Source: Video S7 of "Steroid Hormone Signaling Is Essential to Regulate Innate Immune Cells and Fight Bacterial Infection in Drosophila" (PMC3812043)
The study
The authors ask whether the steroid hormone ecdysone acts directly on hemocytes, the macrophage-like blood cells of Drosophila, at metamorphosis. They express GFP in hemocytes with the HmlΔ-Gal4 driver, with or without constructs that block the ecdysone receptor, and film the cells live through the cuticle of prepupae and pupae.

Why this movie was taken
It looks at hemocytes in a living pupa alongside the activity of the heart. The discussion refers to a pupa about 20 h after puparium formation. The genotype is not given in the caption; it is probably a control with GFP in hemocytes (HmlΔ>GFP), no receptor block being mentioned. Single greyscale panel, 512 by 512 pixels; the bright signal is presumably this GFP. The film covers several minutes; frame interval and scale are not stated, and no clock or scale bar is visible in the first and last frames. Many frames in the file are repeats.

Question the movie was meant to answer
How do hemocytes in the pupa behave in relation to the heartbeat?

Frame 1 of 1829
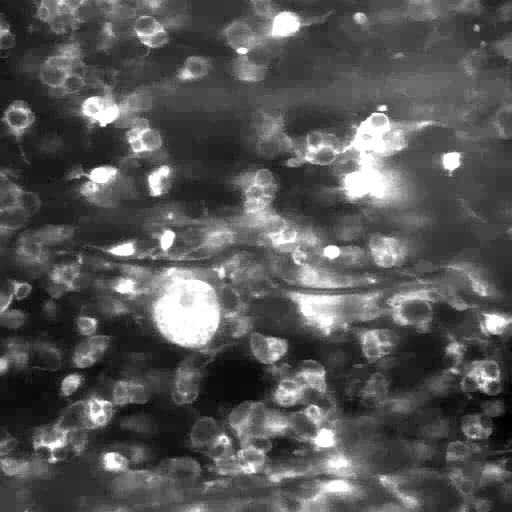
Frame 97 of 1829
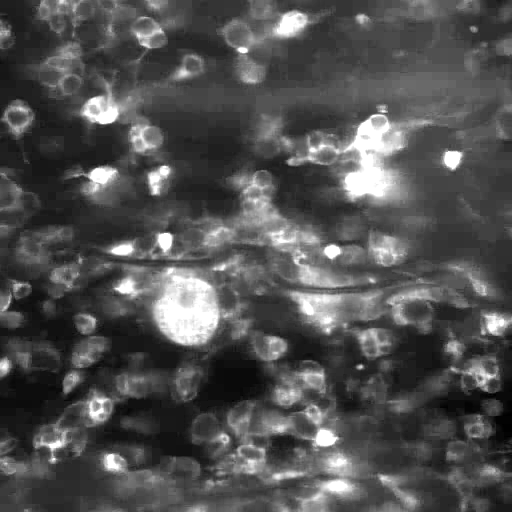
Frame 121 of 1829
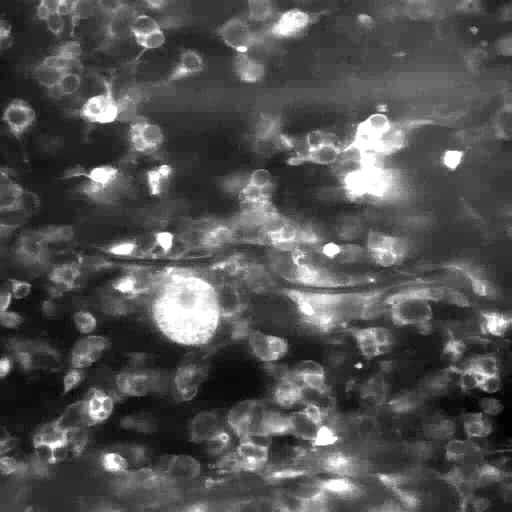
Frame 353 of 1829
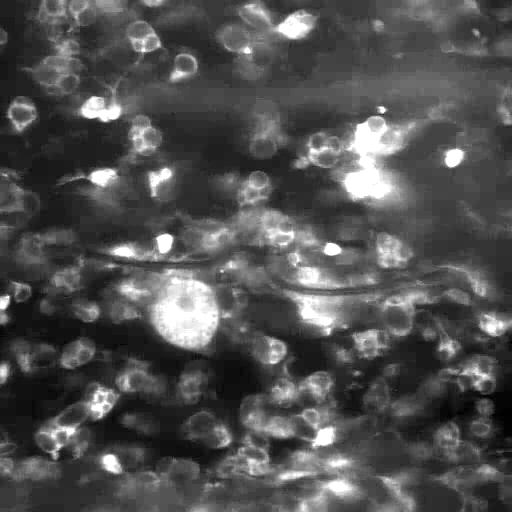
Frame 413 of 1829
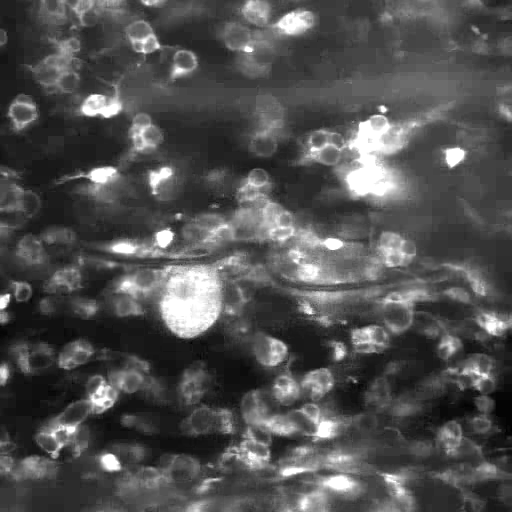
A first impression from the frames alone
One phagocyte goes from many small vacuoles to a single large one. Seen: for most of the movie this cell is a bright honeycomb around several small dark vacuoles (clear at 1, 262, 1233, 1463). From about 1620 the partitions become uneven. By 1776-1829 a thick, polygonal bright rim surrounds one dominant dark space, and the cell has scarcely changed place. Inference: vacuoles may have fused or been digested and consolidated, so the movie could capture late cargo handling rather than uptake. The notes treat vacuole changes mainly as depth effects and do not mention this one. Rotation, or a different optical section through one large vacuole, remains possible.

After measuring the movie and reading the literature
Blood cell turns, showing an existing big vacuole
A fly blood cell that seems to merge many small bubbles into one has carried the big bubble along one edge for at least the last three quarters of the film, and it takes centre stage because the cell's contents turn, while a few small bubbles stay in view.

The first reader saw a pupal hemocyte turn from a honeycomb of small vacuoles into a cell with one large dark space, and suggested fusion or consolidation of cargo. What cannot be tested comes first: there is no z-stack and no phagosome marker, so total vacuole volume and turning in depth are out of reach. Everything below concerns one cell in one movie.

The cell's appearance does change, mostly around frames 1700-1750, and it is one cell throughout. But the sequence is not many-to-one. A dim-rimmed dark body sits on the upper-left edge by about frame 389-413 and was outlined in 37 of 37 sampled frames to the end. At 1233 and 1461, given as clear honeycombs, it is already the biggest dark space. It was easy to miss: its outer rim was faint beside saturated cytoplasm, then brightened to over 210 grey levels by 1741.

Between 1461 and 1829 this vacuole moves about 100 degrees anticlockwise and inward, from 13 to 5-7 pixels from the centre. I looked for partitions dissolving in all 32 decoded frames from 1641 to 1765 and saw none open into the large space; two lower small vacuoles slide to the edge and leave the section. Small dark spaces remain at upper right in the last frame.

The best reading is that the cell rolls, partly out of the plane. Evidence against a simple turn: the texture turns only about 46 degrees, with poor matching at 1637-1685, so internal flow may contribute. The large vacuole's section area also rises, which a cut nearer its equator or true swelling would both explain. A global focus change is unlikely, as the adjacent cell is unchanged (-2 degrees). One of my control windows proved not to lie on a cell and is discarded; only one other multi-vacuole cell seems to turn (+30 degrees), weakly by eye.

How the large vacuole came into view at 293-413 is uncertain: an arc closing into a ring could be uptake or entry into focus.

The source paper shows large and small vacuoles side by side in 18 h hemocytes (Fig 1C, Fig 2A) and rising granularity (Fig S1). Its caption for this film concerns only the heartbeat. True phagosome fusion is known in Drosophila embryonic macrophages (PMC7612538), but is not seen here. Movies S1 and S5 hold no honeycomb cells.

Verdict: a real change of view, wrongly read as a change of content; low interest.

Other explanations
1. Fusion of the small vacuoles into one large vacuole: about 3% as the cause. Against: the large one exists more than 1,200 file frames before; 0 of 32 frames show a wall opening; small ones persist. For: section area rises and two small ones vanish; a fusion at another depth could be hidden.
2. Intracellular flow: vacuoles rearrange in a cell that does not turn. About 13%. For: vacuole angle changes more than texture. Against: outline and texture turn together and the lower vacuoles exit together.
3. Focus or stage drift: about 2% as sole cause. Against: adjacent left cell unchanged. For a local part: the cell just below sharpens over 1461-1821.
4. Replacement by a second cell: under 1%.
5. Swelling of the large vacuole: may contribute; a cut nearer its equator explains the larger area equally well. Under 2% as sole cause, because it does not explain the change of position.

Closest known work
Nearest opened: PMC7612538 (passages), live Drosophila embryonic macrophages; reports fusion of a phagosome of necrotic debris with a phagolysosome holding an apoptotic corpse. Same: fly macrophages full of corpses. Differs: embryo, cargo reporter, true fusion; none is seen here.
PMC3812043 (source, passages and Figs 1, 2, S1): same cells and stage with mixed vacuole sizes; no dynamics in the passages read.
PMC3972680 (opened, passages): adult hemocytes with very large protruding Lamp1-GFP structures; bacterial cargo.
PMC12393715 (opened, passages): pupal hemocytes hold muscle pieces; no vacuole fusion in those passages.
PMC10560556 (searched, no match for vacuole or fusion). PMC4855724 (passages): muscle histolysis only. PMC3863427: search opening only, not opened.
Left as new: nothing of biological weight; only the caution that a turning cell can mimic vacuole fusion in a single plane.

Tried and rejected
Fusion of small vacuoles (0 of 32 frames with a wall opening; big one pre-exists). Global focus or brightness change. Cell replacement. Automatic census as main evidence (misses visible vacuoles). Contour area as a growth measure (noisy while the rim is faint). Engulfment versus focus entry at 293-413 (profiles did not decide). Rotation value of -22 deg for a supposed 'tetrad' at (324,178): discarded, because a check shows that window lies on the halo of the bright clump, not on a cell; the earlier statement that two other cells turn is withdrawn.

